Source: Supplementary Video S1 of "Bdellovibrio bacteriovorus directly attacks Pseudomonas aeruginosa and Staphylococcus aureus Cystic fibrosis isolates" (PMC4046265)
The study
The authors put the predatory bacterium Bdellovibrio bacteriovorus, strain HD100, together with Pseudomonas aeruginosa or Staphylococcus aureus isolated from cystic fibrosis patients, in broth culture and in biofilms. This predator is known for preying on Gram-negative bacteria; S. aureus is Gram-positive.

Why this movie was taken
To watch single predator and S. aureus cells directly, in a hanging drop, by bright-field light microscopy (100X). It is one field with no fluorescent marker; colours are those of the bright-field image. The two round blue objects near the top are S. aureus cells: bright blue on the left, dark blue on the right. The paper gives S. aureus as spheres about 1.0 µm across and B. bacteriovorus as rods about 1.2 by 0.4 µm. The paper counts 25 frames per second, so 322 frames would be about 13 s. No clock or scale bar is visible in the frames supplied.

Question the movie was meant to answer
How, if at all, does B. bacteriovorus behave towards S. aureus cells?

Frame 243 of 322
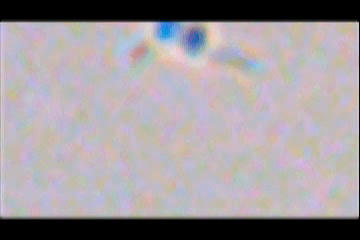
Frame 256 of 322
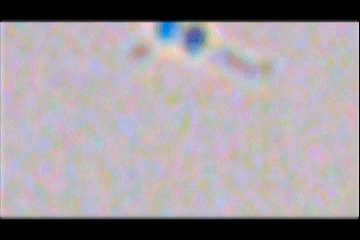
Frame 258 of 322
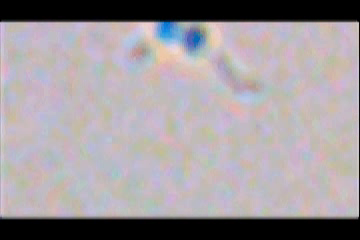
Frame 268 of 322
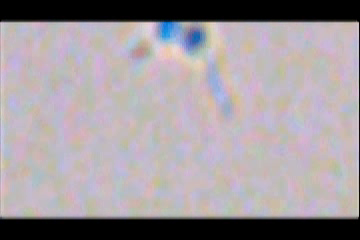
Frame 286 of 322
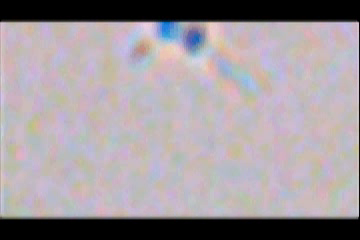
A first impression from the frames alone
The rod's bend reverses direction at about the same place along its length. Seen: in frames 248-258 the far part hooks outward, the body is nearly straight at 266-268, and at 276 the far part hooks the opposite way, with the bend again somewhat past the middle. The frame-10 swimmer also looks mildly S-shaped. Inference: a permanently kinked or helical cell rolling about its long axis would do this, as would two joined cells hinging at their junction. Rolling while held would imply a swivelling attachment, which the notes do not explore.

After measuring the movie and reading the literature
Attached curved predator's bend flips sides
In one film, one predatory bacterium held by one end to a Staphylococcus cell looks bent one way, then nearly straight, then bent the other way; a stiff curved cell rolling while it hangs on would look like this, but rolling itself was not shown.

Rolling was not tested directly and this film probably cannot test it; what follows separates the seen from the inferred.

Bdellovibrio attaches to prey by one pole and carries its flagellum at the other. Here one predator hangs from a Staphylococcus cell, and the first reader noticed its outer half bending one way and then the other.

The observation holds for 1 twisting cell and 1 well-resolved reversal. The traced midline gives about -20 to -26 degrees at frames 258-264, near zero at 268-273, and +37 to +42 at 276-282. A second trace agrees and the shapes are plain by eye. Straight synthetic rods read 0.7 +/- 2.3 degrees. Single colour channels do less well: red gives -6 and -61 at neighbouring negative frames, and green fails on the positive ones. An earlier reversal near the 234-240 swing rests on one strong picture. Frames 246-252 are S-shaped rather than hooked. 'The same place' means only 'near the middle', because smooth bends elsewhere are pulled there by the measurement. Only 205 of 322 frames are distinct.

The simplest account is geometry. HD100 has curvature built into its wall (PMC8938487), and the paper's micrographs show curved predators on S. aureus joined by a narrow end, flagellum free. A stiff curved rod turning about its length would look bent, straight, then bent the other way. Focus colour shifts with bend (rank correlation 0.64), so depth changes too, though that does not single out roll. Defocus alone is unlikely: frames of similar focus colour span -19 to +42 degrees. In the other movie, a steady curved predator has 23 of 23 averages at or below zero, but averaging could hide quick flips and single pictures sometimes read positive.

Against roll, the jump from 274 to 276 is abrupt, the extremes are unequal, the S-shape does not fit a planar arc, and the later bend stays small. I put roll at about 60%, flexing at 22%, a hinged pair at 8%.

The source paper already says this predator bends, then twists for about 11 s, contrasts it with steady ones, and prints frames of differing curvature. It does not mention the reversal or discuss a swivelling bond. What is left as new is small: a side change of the bend in one cell, most likely a view of known curvature during a reported twist. The work it cites for twisting on Gram-negative prey was not read. A swivelling bond is an untested idea that needs fast three-dimensional imaging of many cells.

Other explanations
1. True flexing of the body, perhaps pushed by its own flagellum, 22%. For: abrupt onset at 276, unequal extremes, S-shape, and the paper's phrase 'bending of its cellular body'. Against: a permanently curved cell does not need it; Movie2's steady rod keeps one average sign, with the limits stated.
2. Two joined cells hinging, or an elongated pair, 8%. For: about 2 um visible against the stated 1.2 um; bend near the middle. Against: no constriction or second outline seen; smooth arc at 279-282. Bend position cannot be resolved, so not excluded.
3. Tilt and defocus without roll or flex, 7%. For: bend and colour covary. Against: 28 frames of similar focus colour span -19 to +42 deg.
4. Noise, compression or blended frames, 3%. For: blends exist (262), and single-channel traces are unstable. Against: straight synthetic rods SD 2.3 deg; both shapes persist over several new pictures and are plain by eye.

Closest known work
Nearest: PMC4046265 (source, opened): the same cell; reports twisting and body bending and prints frames with differing curvature. Left as new: only that the bend changes side, in 1 cell.
PMC8938487 (opened at passages): HD100 is vibrioid, curvature made by Bd1075, mutants straight. Same: a permanent curve that could explain the bend. Differs: no attached rolling cell in the passages read.
PMC10482364 (opened at passages): cites Bd1075 curvature; nothing on rotation or bending matched.
PMC10225642, PMC4237445, PMC8289219 (word searches): no match.
PMC6232129, PMC11055950 (word searches): nothing relevant on rotation of the attached predator.
PMC10866024 (opening only): cell bodies counter-rotate against the flagellum.
Medina et al. 2008, cited by the source for twisting on Gram-negative prey, was not opened; it may already cover this.

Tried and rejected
First tracing stopped short of the tip and was discarded. Green-only tracing fails on cyan frames; red-only is unstable on brown ones. The fixed-kink claim was dropped because the method pulls broad bends to the middle. Movie2 single-picture traces scattered by up to about 16 deg with both signs, so 15-picture averages were used, which cannot exclude fast flips. 'Several reversals' was narrowed to one clear and one weak. Focus difference between middle and ends, the direct roll prediction, was not measured. No roll rate or period is claimed. Nine searches found no report of bend reversal in an attached Bdellovibrio; they reach only open papers' titles and abstracts.

